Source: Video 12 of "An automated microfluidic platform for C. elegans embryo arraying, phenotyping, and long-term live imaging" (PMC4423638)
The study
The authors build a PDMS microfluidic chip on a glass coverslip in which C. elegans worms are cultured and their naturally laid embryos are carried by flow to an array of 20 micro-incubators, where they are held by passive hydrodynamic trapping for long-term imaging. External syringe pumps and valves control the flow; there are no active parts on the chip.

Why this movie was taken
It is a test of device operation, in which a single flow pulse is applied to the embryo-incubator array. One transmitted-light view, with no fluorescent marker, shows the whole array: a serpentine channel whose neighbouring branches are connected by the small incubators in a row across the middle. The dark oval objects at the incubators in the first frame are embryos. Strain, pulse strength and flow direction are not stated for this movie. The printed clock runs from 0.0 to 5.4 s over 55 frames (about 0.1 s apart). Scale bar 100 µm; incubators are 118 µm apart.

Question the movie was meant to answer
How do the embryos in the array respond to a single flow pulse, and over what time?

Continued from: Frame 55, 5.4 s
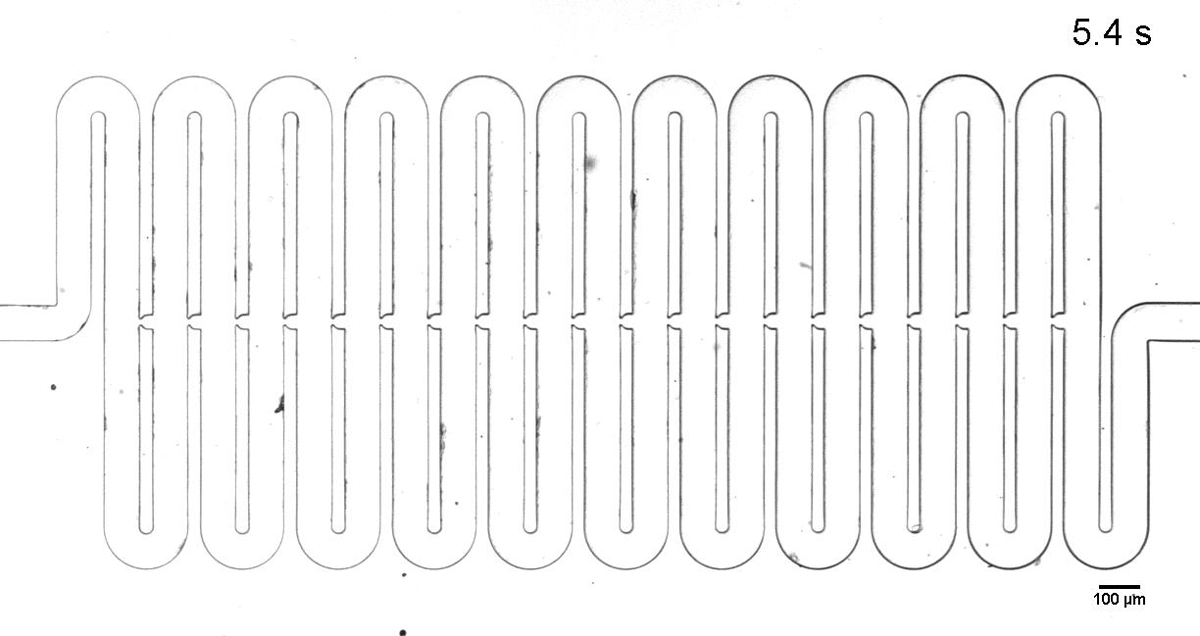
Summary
Each *C. elegans* embryo, enclosed in a protective eggshell, lodges in an incubator that forms a shortcut between serpentine branches. Pressure from mouth to narrow gap seats it, and its own bulk then plugs the shortcut. All 20 sites start occupied, and the embryos rest until about 0.8 s. They then creep deeper, most by 1–6 µm at 2.1 s, while the elastic channel widens, first at the high-numbered, probably upstream, end; both suggest gradually rising pressure. The second site, with a ragged occupant, empties between 2.4 and 2.5 s. Smooth, apparently intact embryos follow from 2.9 s, leaving 14 occupied sites at 3.2 s and three at 3.7 s. Clearance sweeps from the upstream end, with brief recaptures downstream. The first site empties by 4.2 s and the seventh by 4.3 s. One embryo recaptured at the first site leaves by 4.6 s, and the array stays empty to 5.4 s. Exit occurs through the gap: several embryos are seen pinched in it, and the walls flex too.

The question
The movie answers the displacement and timing clearly, but the mechanism and the embryos' fate only partly. The embryos respond passively: they seat deeper, then slip out suddenly and at different times. All are removed within about 3.8 s of the first shift and 2.1 s of the first loss, most between 2.9 and 3.7 s. The 0.0 s frame shows the loaded baseline, 2.8 s an embryo partly through its gap, 3.2 s partial release, 4.4 s the single recaptured embryo, and 5.4 s complete clearance. The final slip falls between frames. Upstream branches, about 84 µm wide at rest, are still about 4 µm wider at 5.4 s, so the pulse has not visibly ended. In the paper's trapping movie, by contrast, channel width does not change and lodged embryos stay; in its high-pressure movie, embryos leave as the channel widens. Flow strength and survival remain unknown.

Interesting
First, embryos change shape in two ways before release. Some become short, round and dark, like the eighteenth at 2.8 s, probably turning end-on or bulging in depth, because their contents cannot be compressed. Others, like the twentieth from 2.8 to 3.0 s, are pinched in a gap about half their width. Confidence is high for the shape changes and low for the cause of rounding. High-speed, high-magnification imaging of labelled eggshells would separate turning from deformation.

Second, embryos yield at different times: the seventh held until 4.2 s although the sixth and eighth sites had cleared by 3.7 s. Size, stage or shell stiffness could matter, but the first eight sites to empty were all even-numbered, so device effects also compete. The variation is clear, but a biological cause is uncertain. Pressure ramps with staged, measured embryos randomised across sites would test it.

Third, embryos leave no visible fragments behind, suggesting release without gross rupture or firm adhesion. Indentation tests show that intact eggshells can deform by 10–15 µm before rupture [PMC7196560], so this is plausible. Confidence is moderate, because flow could remove remains. Collecting released embryos and comparing dye exclusion, division timing and hatching with unpulsed controls would test for hidden damage.

